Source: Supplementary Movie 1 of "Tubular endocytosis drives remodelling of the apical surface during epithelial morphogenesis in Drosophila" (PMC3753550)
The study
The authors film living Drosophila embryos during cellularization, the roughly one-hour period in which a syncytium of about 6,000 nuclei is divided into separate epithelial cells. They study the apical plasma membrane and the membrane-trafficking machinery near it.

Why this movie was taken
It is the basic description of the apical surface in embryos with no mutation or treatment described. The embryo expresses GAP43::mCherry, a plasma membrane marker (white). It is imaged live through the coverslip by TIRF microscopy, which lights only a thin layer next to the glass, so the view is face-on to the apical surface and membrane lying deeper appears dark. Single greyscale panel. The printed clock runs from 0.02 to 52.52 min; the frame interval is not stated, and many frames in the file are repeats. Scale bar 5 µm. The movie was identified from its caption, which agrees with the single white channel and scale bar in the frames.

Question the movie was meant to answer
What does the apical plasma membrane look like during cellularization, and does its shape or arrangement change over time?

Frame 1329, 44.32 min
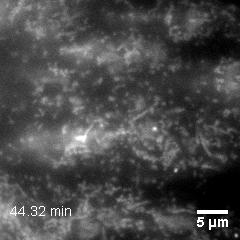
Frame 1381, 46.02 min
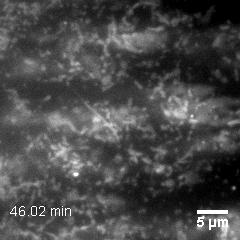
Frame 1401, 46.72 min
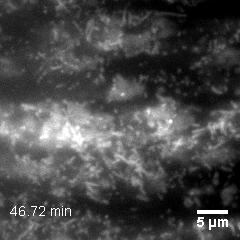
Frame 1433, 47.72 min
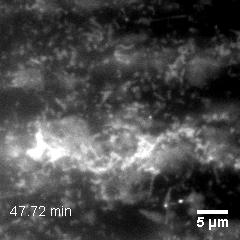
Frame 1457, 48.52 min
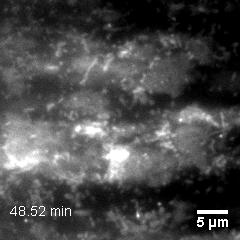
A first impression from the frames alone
Projection loss coincides with directional sliding and ends in areas elongated along the slide, as if tissue stretch unfolds the apical membrane reserve. Seen: sliding begins near 40.5 min, as the steepest fall in thread cover starts. Even areas are roughly round at 47-49 min but about 9-12 by 5-6 µm at 52.52 min, with their long axis along the slide. Known: microvilli and folds can act as a membrane reserve, and gastrulation movements can stretch neighbouring epithelium. Inference: pulling may draw out the reserve, so late smoothing could be partly mechanical rather than driven only by endocytosis or by supply to the furrows. Coincidence in one embryo does not show cause, and an elongated area may hold several apices.

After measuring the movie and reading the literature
Sliding embryo surface smooths without measurable local stretch
At the end of the movie of one fly embryo the surface slides sideways while it becomes smoother, but in none of five time windows does the tissue in view lengthen on average, and the long areas seen at the end already look long where they enter the picture.

Early Drosophila cells carry a forest of membrane threads that disappears as the epithelium forms. The first reader noticed that the loss coincides with a sideways slide and ends in elongated areas, and proposed that stretch pulls the membrane reserve flat. This is one embryo, and cause cannot be tested in it: there is no junction marker, no non-sliding wild-type membrane movie, and thread loss within tracked patches is too small to measure over a minute.

The slide is real. The surface is nearly still to about 39 min, then accelerates leftward to about 7 µm/min. Late elongation is real too: length/width rises from about 1.3 to 2.4. The starting shapes were not simply round; at 48.6 min one area was already about 16 µm long.

The proposed stretch is absent. The velocity gradient along the slide is slightly negative in 5 of 5 windows, while synthetic stretches from +0.02 per minute were recovered. Tracked pairs keep their spacing in 4 of 4 windows to within about 0.02 per minute on median, with wide scatter. Deformation does not predict thread loss in 4 of 4 windows, a test without a positive control. There is small widening across the slide in 4 of 5 windows, roughly cancelled by the shortening. This meets the reader's refutation: marks that translate without separating.

Tissue travels 60-67 µm through a 39 µm field, so the view turns over. In 3 of 3 windows after 48 min elongation is highest in the incoming third and lowest in the outgoing third. The areas therefore seem to enter long rather than lengthen in view, though these differences are near the measure's bias.

Timing is mixed. Thread cover falls well before the slide on two of three metrics, but the contrast-normalised one puts about 70% of the fall after 40 min, and the absolute metric is sensitive to haze. The coincidence is not excluded; the stretch in view is.

The best explanation is flattening as the paper describes (Fig. 1) overlapping with tissue movement, inferred to be gastrulation; rolling of the embryo is a rival. Smooth apices without common elongation in Fig. 1f and Supplementary Fig. S7c, judged by eye, show that smoothing does not require elongation. Dark bands, extracellular space by Supplementary Fig. S2, help shape the bright areas.

What survives is narrow: stretch and smoothing upstream, before entry. Pulling of ectoderm by endoderm invagination is known (PMC4636290). A junction marker and a field that follows the cells would decide. Late fixed-window cover values in this movie mix flattening with cell replacement; whether the embryos of Fig. 1i slid is unknown.

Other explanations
1. Stretch inside the view draws out the reserve (first reader): about 3%. If width stayed fixed, a rise from 1.72 to 2.42 in about 3 min needs roughly +0.1 per min; measured -0.02 to -0.035. Limit: field average and noisy pairs; stretch within single cells could be missed.
2. Cells were stretched upstream and lost folds there: about 10%. The incoming edge is already elongated, which fits, but how it became so and whether that caused smoothing is untested. AP pulling of ectoderm is known (PMC4636290).
3. Widening ACROSS the slide unfolds the surface: about 5%. Transverse strain is positive in 4 of 5 windows but small and roughly balanced by shortening along the slide, so net area gain is near zero (sums -0.001, +0.024, -0.017, +0.001, -0.036 per min).
4. Bands of uneven contact or extracellular space cut bright areas into strips: about 35% as a contributor, not exclusive. For: strong horizontal bands in lab means, dark rows in Fig. 1d,f, dark = extracellular space in Supplementary Fig. S2. Against: bands drift in y and flattened images keep the effect.
5. Whole-embryo rolling or drift under the agar: about 15% as the cause of the slide. Near-uniform translation fits; it would also give no stretch.
6. Endocytosis-driven flattening (source paper): compatible; not tested by this movie.

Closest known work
Nearest opened: PMC3753550 (same movie; same flattening, attributed to dynamin-dependent endocytosis; no slide or strain) and PMC4636290 (passages; ectoderm elongates along AP as the posterior endoderm invaginates, and along DV towards the mesoderm, with cell area rising; a search of its text for microvilli returned nothing). What is left as new is only a negative: no lengthening along the slide in this one field. PMC9081377 (passages; lateral ectoderm in mesoderm invagination; no microvilli passage). Seen as abstracts only: PMC11081494 (ectoderm deformed by mesoderm pull), PMC7156592 (microvilli unfolding as a membrane supply in Dictyostelium division), PMC12839969 (apical villi depleted as furrows extend in syncytial cycles). From memory, Figard and Sokac's work on a microvillar reserve for furrows; not returned by checks, so a lead only.

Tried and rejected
Fixed-threshold cover was rejected for comparing embryos: it reads 0.014 late in shibire although threads plainly remain. Skeleton cover in shibire also falls on the absolute scale (0.104 to 0.050) but less with normalisation (0.079 to 0.067), so my absolute metric is partly a haze and contrast measure; this weakens the early-decline evidence in the main movie too. Raw anisotropy (3.03 at 50-51.3 min) was replaced by the flattened value (1.95). Motion blur was rejected from puncta shape (5.8/5.0 px late, 5.9/4.9 early). No repeated frames among the consecutive stored pairs tested. Material-frame cover change too noisy. Cell outlines could not be segmented reliably; true apical area not measured.

